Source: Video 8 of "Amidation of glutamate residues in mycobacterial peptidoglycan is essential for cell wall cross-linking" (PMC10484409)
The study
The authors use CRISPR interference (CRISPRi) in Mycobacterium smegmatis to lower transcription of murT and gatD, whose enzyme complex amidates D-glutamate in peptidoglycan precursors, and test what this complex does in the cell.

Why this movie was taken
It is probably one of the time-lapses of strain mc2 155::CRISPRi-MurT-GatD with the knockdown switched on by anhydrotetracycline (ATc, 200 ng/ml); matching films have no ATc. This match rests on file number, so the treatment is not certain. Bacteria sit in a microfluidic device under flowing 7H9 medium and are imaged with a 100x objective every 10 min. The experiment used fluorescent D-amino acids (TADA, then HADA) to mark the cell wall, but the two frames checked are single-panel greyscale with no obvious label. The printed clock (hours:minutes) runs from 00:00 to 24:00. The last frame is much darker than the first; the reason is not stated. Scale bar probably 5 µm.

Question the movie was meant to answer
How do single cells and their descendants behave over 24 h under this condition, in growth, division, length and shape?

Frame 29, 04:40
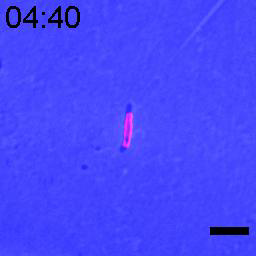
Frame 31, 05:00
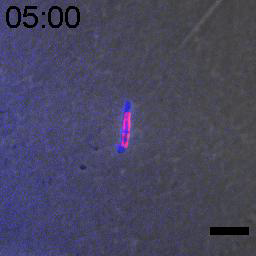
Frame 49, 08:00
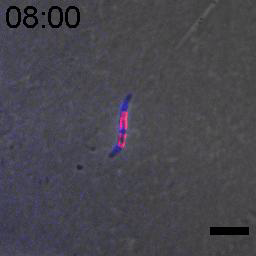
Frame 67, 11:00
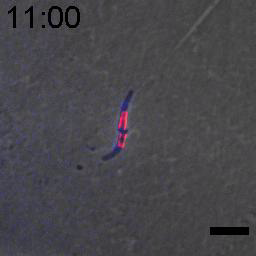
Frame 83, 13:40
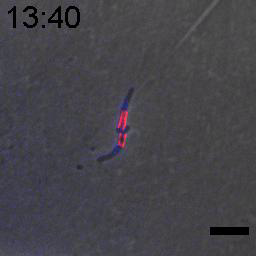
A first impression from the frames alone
About five hours pass between the visible cross-band and outgrowth on its two flanks. Seen: the HADA band is present by 05:00, stays narrow and fixed, and projects beyond the flanks only from about 10:30, forming a clear cross shape by about 13:40. Established: septum building, cytokinesis and wall splitting are separate steps in mycobacteria, and new poles need hydrolase-mediated splitting. In the notes' comparison, Video 6 has paired new poles by about 06:30. Inference: septum placement and building were on time, but splitting or activation of the new poles was delayed. Poorly amidated septal wall could be a poor substrate for hydrolases or slow to be remodelled, but this is a guess. Septal wall yielding sideways remains possible for the early cross shape.

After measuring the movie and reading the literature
Slow division in a slow-growing knockdown bacterium
In one knockdown bacterium the two new cell ends push out about five to six hours after its division band is first visible, against under two and a half hours in one normal cell, and most of that difference goes with the slower growth of the whole cell.

The cause the first reader proposed cannot be tested here: no film marks septum closure, hydrolases or amidation, and only one induced and one uninduced cell have both ends of the interval dated.

A mycobacterium divides by building a cross-wall, splitting it, then growing from the two new ends. This cell is an ATc-induced knockdown cell: it is panel I of Supplementary Fig S4. Its band is clear from 05:00, when the HADA glare ends. Outgrowth appears at about 09:40 by eye, 10:00-10:40 by width and 10:50-11:10 by a stricter threshold. The interval is 4.7-6.2 h. In the uninduced Video 6 cell (Fig S3 panel III) it is 1.3-1.8 h, at most 2.3 h. So the observation stands, in 1 of 1 dated induced cells.

The claim that building was on time and splitting alone was late is not supported. The whole cell was slow: 4.8 px/h across the interval against 13.2 in Video 6, or 0.072 against 0.163 per hour for its length. Length added is similar, 23-29 against 18-30 px. The septal site was also still changing: TADA in the gap fell from 0.61 to 0.22 of its neighbours between 05:00 and about 08:00, which may mean septal wall was still being added. Video 7, also induced but still extending at 12 px/h, had a midline TADA band by 03:00 and widened at 04:20-05:00. In these three cells timing follows growth speed rather than treatment, though Video 7 gives only a lower bound.

Some evidence goes against me. Fold growth in the interval is larger in the knockdown cell, 1.43-1.55 against 1.25-1.39 (1.46 at the extreme). Growth per length slows 2.3-fold while the interval lengthens about 3.3-fold, so about 1.4-fold is unexplained. Video 10 may be a second slow case, but its septum cannot be dated. Published new-pole lag does not scale strictly with interdivision time across species.

Lags of this kind are normal: untreated M. smegmatis takes 160 min from septal spot to visible separation, and new poles lag about 2.9 h. The source paper plots slower doubling and elongation and shows this cell, but gives no such timing in what I read.

I judge general slowing to explain most of the interval, about 65 percent likely, with about 12 percent for a specific delay in splitting or new-pole activation. Only the longer value in one knockdown cell is new.

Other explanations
1. Splitting or new-pole activation specifically delayed by poorly amidated septal wall (first reader). For: about 1.4-fold excess beyond specific growth rate; possible second case in Video 10. Against: excess vanishes in px added; depends on censored band onsets; no hydrolase, membrane or amidation marker. Cause untested. About 0.12.
2. Septation itself late (septal wall still being added at 05:00). For: TADA gap deepens until about 07:30-08:00. Against: label bleed and focus could change gap depth; no membrane marker. About 0.15 as the main cause of any excess, and compatible with the best reading.
3. Normal lag. Untreated M. smegmatis needs 160 min from PBP1a septal spot to visible separation, and new poles lag 2.9 +/- 0.8 h before fast growth. It contributes; it does not alone reach 5-6 h. That lag does not scale strictly with interdivision time across species, which also counts against simple proportional slowing.
4. Detection limits: HADA glare hides band onset and nubs below about 2 px are missed. Shifts ends by about 1 h, cannot erase the difference. About 0.03.
5. Sideways bulging before splitting: the later arms elongate past each other as in Videos 6 and 7. About 0.05.

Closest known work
Nearest: PMC3438161 (opened, passages): untreated M. smegmatis, 160 min from PBP1a-mCherry septal spot to visible invagination and separation, n=10. Same kind of interval; different marker, no knockdown. Left as new: only the longer value in one MurT-GatD knockdown cell.
PMC10484409 (source; opened): same cell; slower doubling and elongation; interval not timed in what I read.
PMC6978421 (opened, passages): new poles lag 2.9 +/- 0.8 h before fast growth; no amidation defect.
PMC3585148 (opened, passages): RipA loss gives unseparated chains; a true splitting defect.
PMC11132681 (opened by keyword): MurT-GatD depletion in BCG; no septal timing in passages returned.
PMC4999543 (abstract only): mechanical daughter separation in actinobacteria.

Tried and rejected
Checks returned nothing and were rewritten. My first version said that division showed no delay beyond slow growth; a check gave a larger fold growth in the main cell, so that was narrowed to 'most of'. Width profile rejected for Video 5 because the bend dominates. HADA contrast of the band too noisy to date. Video 7's HADA midline band appears after widening began, so its TADA band was used as a lower bound. Frames 86-88 (illumination flash) and 143-145 (out of focus) were not interpreted.

